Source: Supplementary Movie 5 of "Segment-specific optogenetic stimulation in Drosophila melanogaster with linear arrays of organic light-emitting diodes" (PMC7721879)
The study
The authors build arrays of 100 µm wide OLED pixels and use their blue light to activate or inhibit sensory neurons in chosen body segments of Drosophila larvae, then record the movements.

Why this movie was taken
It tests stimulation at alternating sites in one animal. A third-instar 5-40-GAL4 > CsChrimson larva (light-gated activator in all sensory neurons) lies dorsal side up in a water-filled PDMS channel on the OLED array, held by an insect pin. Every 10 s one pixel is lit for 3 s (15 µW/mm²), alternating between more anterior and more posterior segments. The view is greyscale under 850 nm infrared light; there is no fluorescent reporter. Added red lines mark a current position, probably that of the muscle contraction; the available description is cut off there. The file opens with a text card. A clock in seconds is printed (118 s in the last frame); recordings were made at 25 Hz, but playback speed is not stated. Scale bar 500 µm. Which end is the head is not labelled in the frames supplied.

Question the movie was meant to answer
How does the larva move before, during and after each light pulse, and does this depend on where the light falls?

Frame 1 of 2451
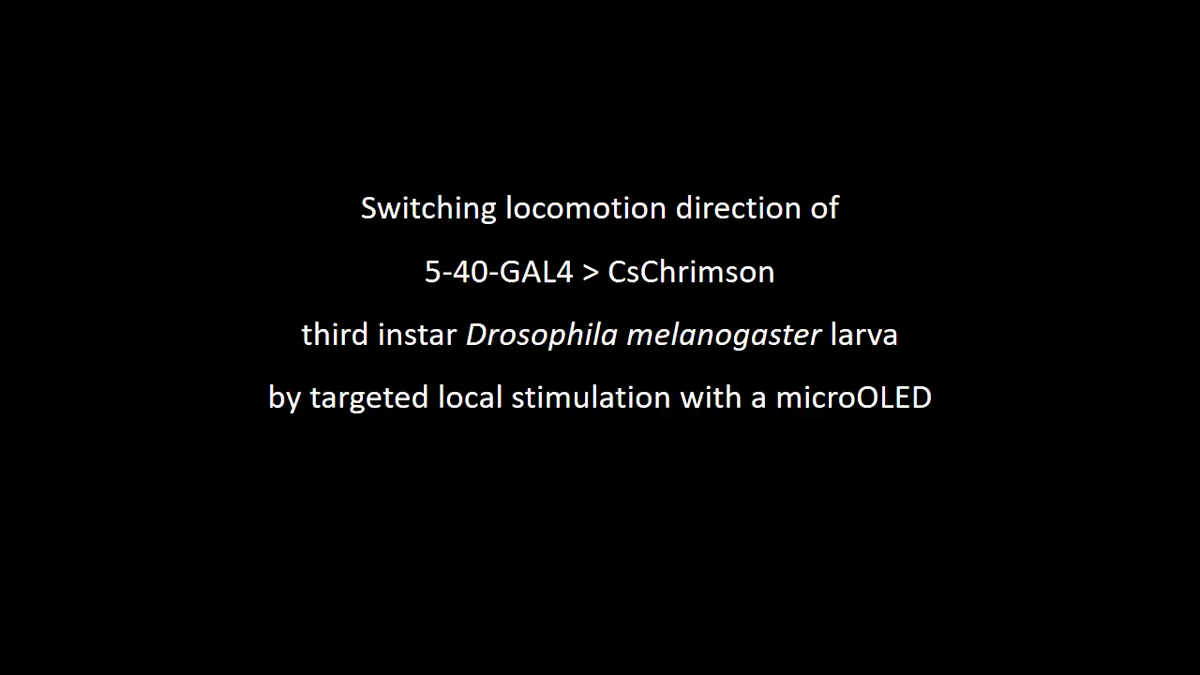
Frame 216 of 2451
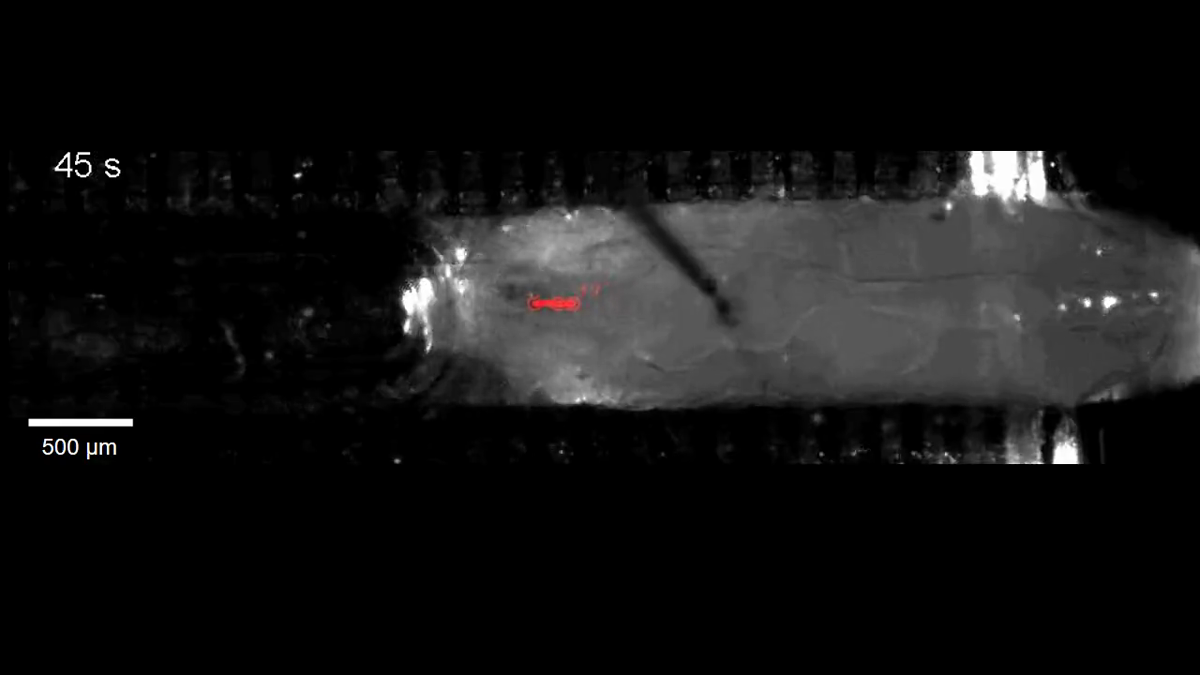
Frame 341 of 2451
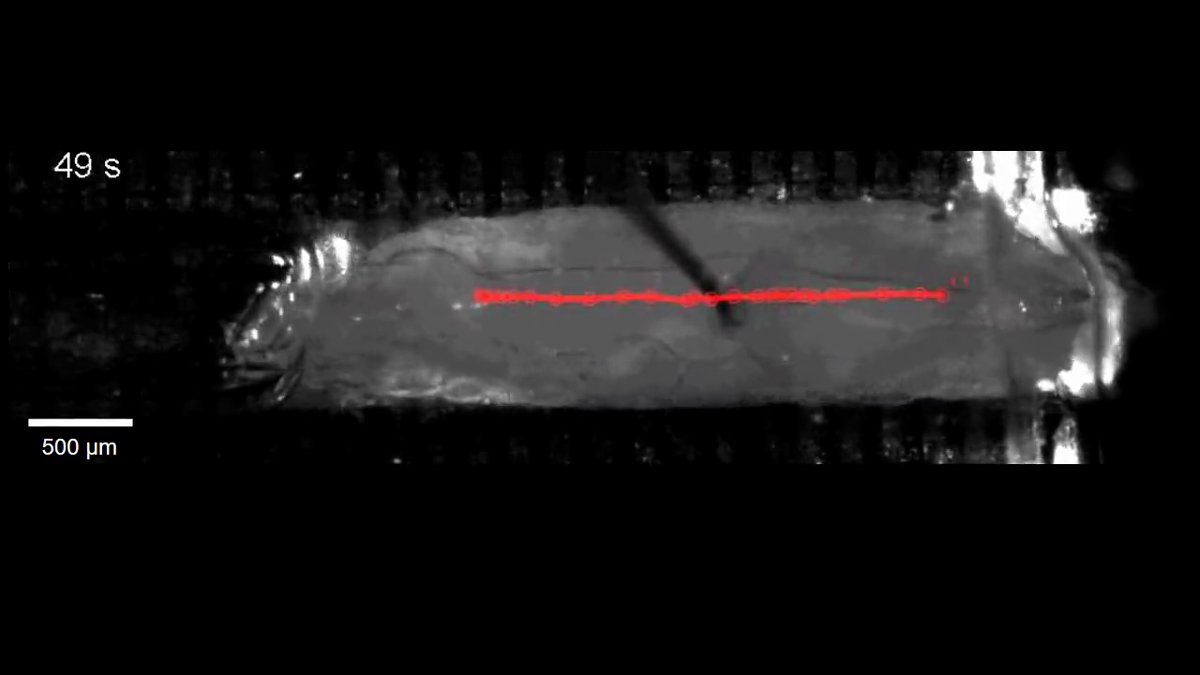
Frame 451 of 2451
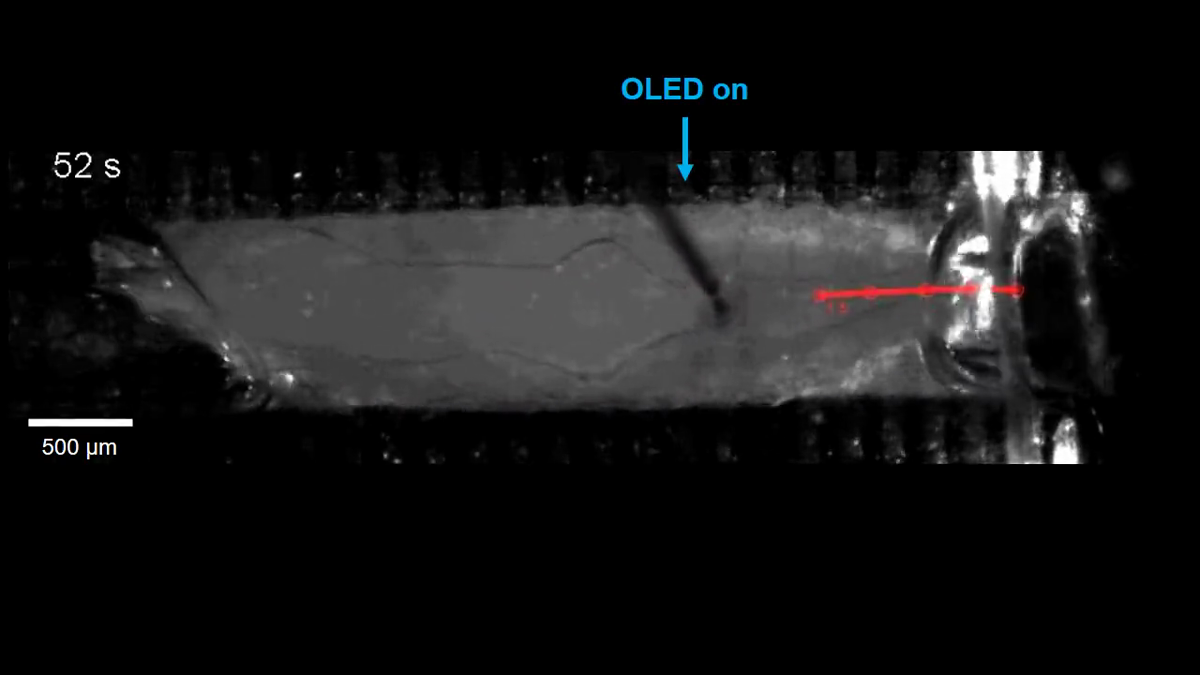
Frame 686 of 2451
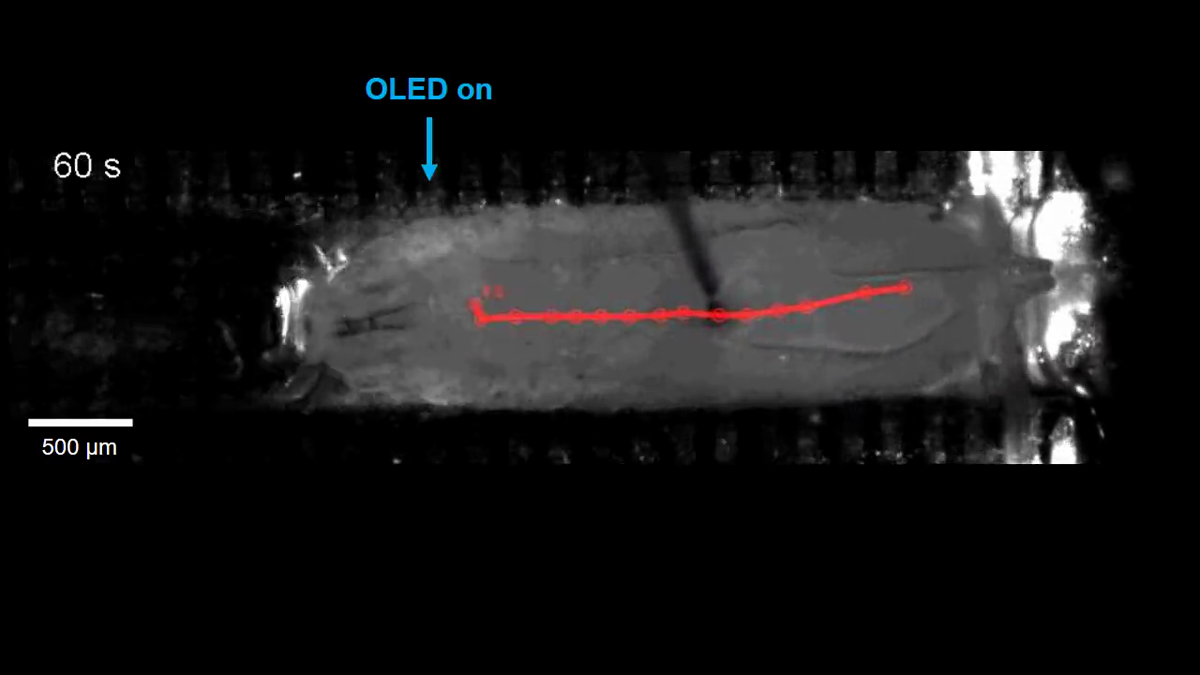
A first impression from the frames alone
The 'unstimulated' backward baseline may be the aftermath of an unseen anterior pulse. My notes called the first waves spontaneous. However, the clip opens at 45 s on a 10 s pulse schedule, and anterior light falls at 60, 80 and 100 s, with mid-body or posterior light between. Extrapolating back puts an anterior pulse at about 40 s, before the clip. In this movie the larva holds backward crawling for about 7 s of darkness after anterior light, so the opening backward waves could be an evoked state that was still running. The 2.6 s period is slower than just after later anterior pulses, which fits either true baseline or a decaying evoked state. Seen: start time, pulse sites and direction. Inferred: the 40 s pulse. If correct, the movie contains no unstimulated behaviour, and its opening direction supports a rule based on light site or history.

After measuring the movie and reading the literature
Movie's "before light" crawl may follow hidden light
The fly larva is already crawling backward when this clip starts at 45 seconds, and the paper's own protocol makes it likely, though not proven, that it had been lit near the front about 5 seconds earlier, so these waves should not be read as natural, unstimulated behaviour.

The test that would decide this could not be run: no recording or light log from before 45 s is available here. What follows concerns one larva.

A larva that backs up before any light means something different from one lit five seconds earlier and still retreating. The film opens at 45 s. Two head-to-tail waves cross the body and a third is starting when the 50 s pulse arrives. The head edge, measured without the drawn tracks, shows the same backward posture. So the observation is confirmed.

Was there light at 40 s? The lit position runs middle, front, rear, front and then repeats; all three comparable pairs 40 s apart agree. Continued backward, this puts the front pixel at 40 s. The Methods give two-minute recordings with 20-30 s of acclimation, and the clock runs to 118 s, so pulses would normally have begun by about 30 s. I give an anterior pulse near 40 s 70%. It is inferred, not seen.

Did it cause the waves? After 3 of 3 visible anterior pulses the larva crawled backward until the next pulse; after 4 of 4 middle or rear pulses it crawled forward. Larvae without restraint rarely make more than one or two backward waves at a time. Against this, the opening interval, 2.64 s, is longer than 8 of 8 dark intervals after anterior light (1.82-2.15 s). In 2 of 3 bouts the rhythm slows from about 1.5 s in the light, but it levels off near 2 s; the third does not slow. Wave duration grows within bouts, yet speed does not fall consistently. A second rhythm measure, mid-body brightness, failed to recover the opening interval. Restraint is a real rival, because ligatures and dead ends promote backward waves. In the paper, 9 of 28 anterior pulses evoked none. I give causation by an earlier pulse 55%.

Nearest known is the source paper itself: it reports that evoked crawling persists and suggests short-term memory. Figure 6c plots this run from 45 s as 'Backwards', with no earlier history and no claim that it was spontaneous. The switching result is unaffected, since direction is compared across each pulse. The other five movies, viewed as frame sheets, use no alternating local pulses and cannot test the idea.

What remains is a caution: do not use 45-50 s as an unstimulated baseline. It is not a new biological finding.

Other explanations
1) Unstimulated backward crawling with 50 s as the first pulse (~15%). For: slower than 8 of 8 later dark intervals. Against: stated acclimation is 20-30 s, though this run could be an exception. 
2) Backward crawling due to pinning or the channel, with or without earlier pulses (~22%). For: a thoracic ligature induces bouts of 3-10 backward waves; dead ends evoke backward waves; this larva is pinned. Against, weakly: the same restrained larva crawls forward after 4 of 4 middle or posterior pulses, so restraint does not by itself fix direction, but this does not exclude it as the default before light. 
3) An earlier pulse at another site or time, or an ineffective 40 s pulse (~7%). For: slow opening interval; 9/28 non-responses. 
4) Overlay or playback artefact (~1%). Against: direction and rhythm appear in the overlay-independent head edge; the file plays at about 30 frames/s against the printed clock; the one-frame flash (frame 771, about 63.4 s) is outside the window.

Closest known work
Nearest: PMC7721879 (source, opened). Same larva; reports site-dependent direction and persistence after light. What is left as new is only a caution: the history before 45 s is not shown, so 45-50 s is not a safe baseline. That is not a new biological result. 
PMC4637366 (opened, passages): backward waves rare without restraint, 3-10 with a ligature, intact period 1.79 ± 0.56 s. 2.64 s is about 1.5 SD away, so it is not abnormal for backward crawling in general. 
PMC12463391 (opened, passages): anterior Wave neurons drive backward and posterior ones forward crawling; supports the site rule only. 
PMC7605633 (opened, passages): head touch, blue light and dead ends evoke backward crawling. 
PMC6097840 (opened, passages): MDN neurons command backward and inhibit forward crawling; no after-effect of seconds in the matched passages. 
PMC13152156 (not opened, search opening only): repeated nociceptor activation sensitises rolling.

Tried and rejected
Track numbers in the red labels: they seem to start near 1 at the clip start, which shows only where tracking began; compression makes them unreliable. 
OLED light in pixels: the top strip includes the drawn arrow and on-body changes vary in sign with motion, so pulse times rest on the authors' arrows. 
Speed as a clock for time since a pulse: no consistent fall. 
Mid-body brightness rhythm: misses and splits waves, and did not recover the 2.64 s opening interval (it gave 1.65 and 0.99 s); the head edge was used because its cycles match the tracks. 
Statement in my first draft that intervals within bouts do not lengthen: corrected, since intervals starting during the light are shorter in 2 of 3 bouts.

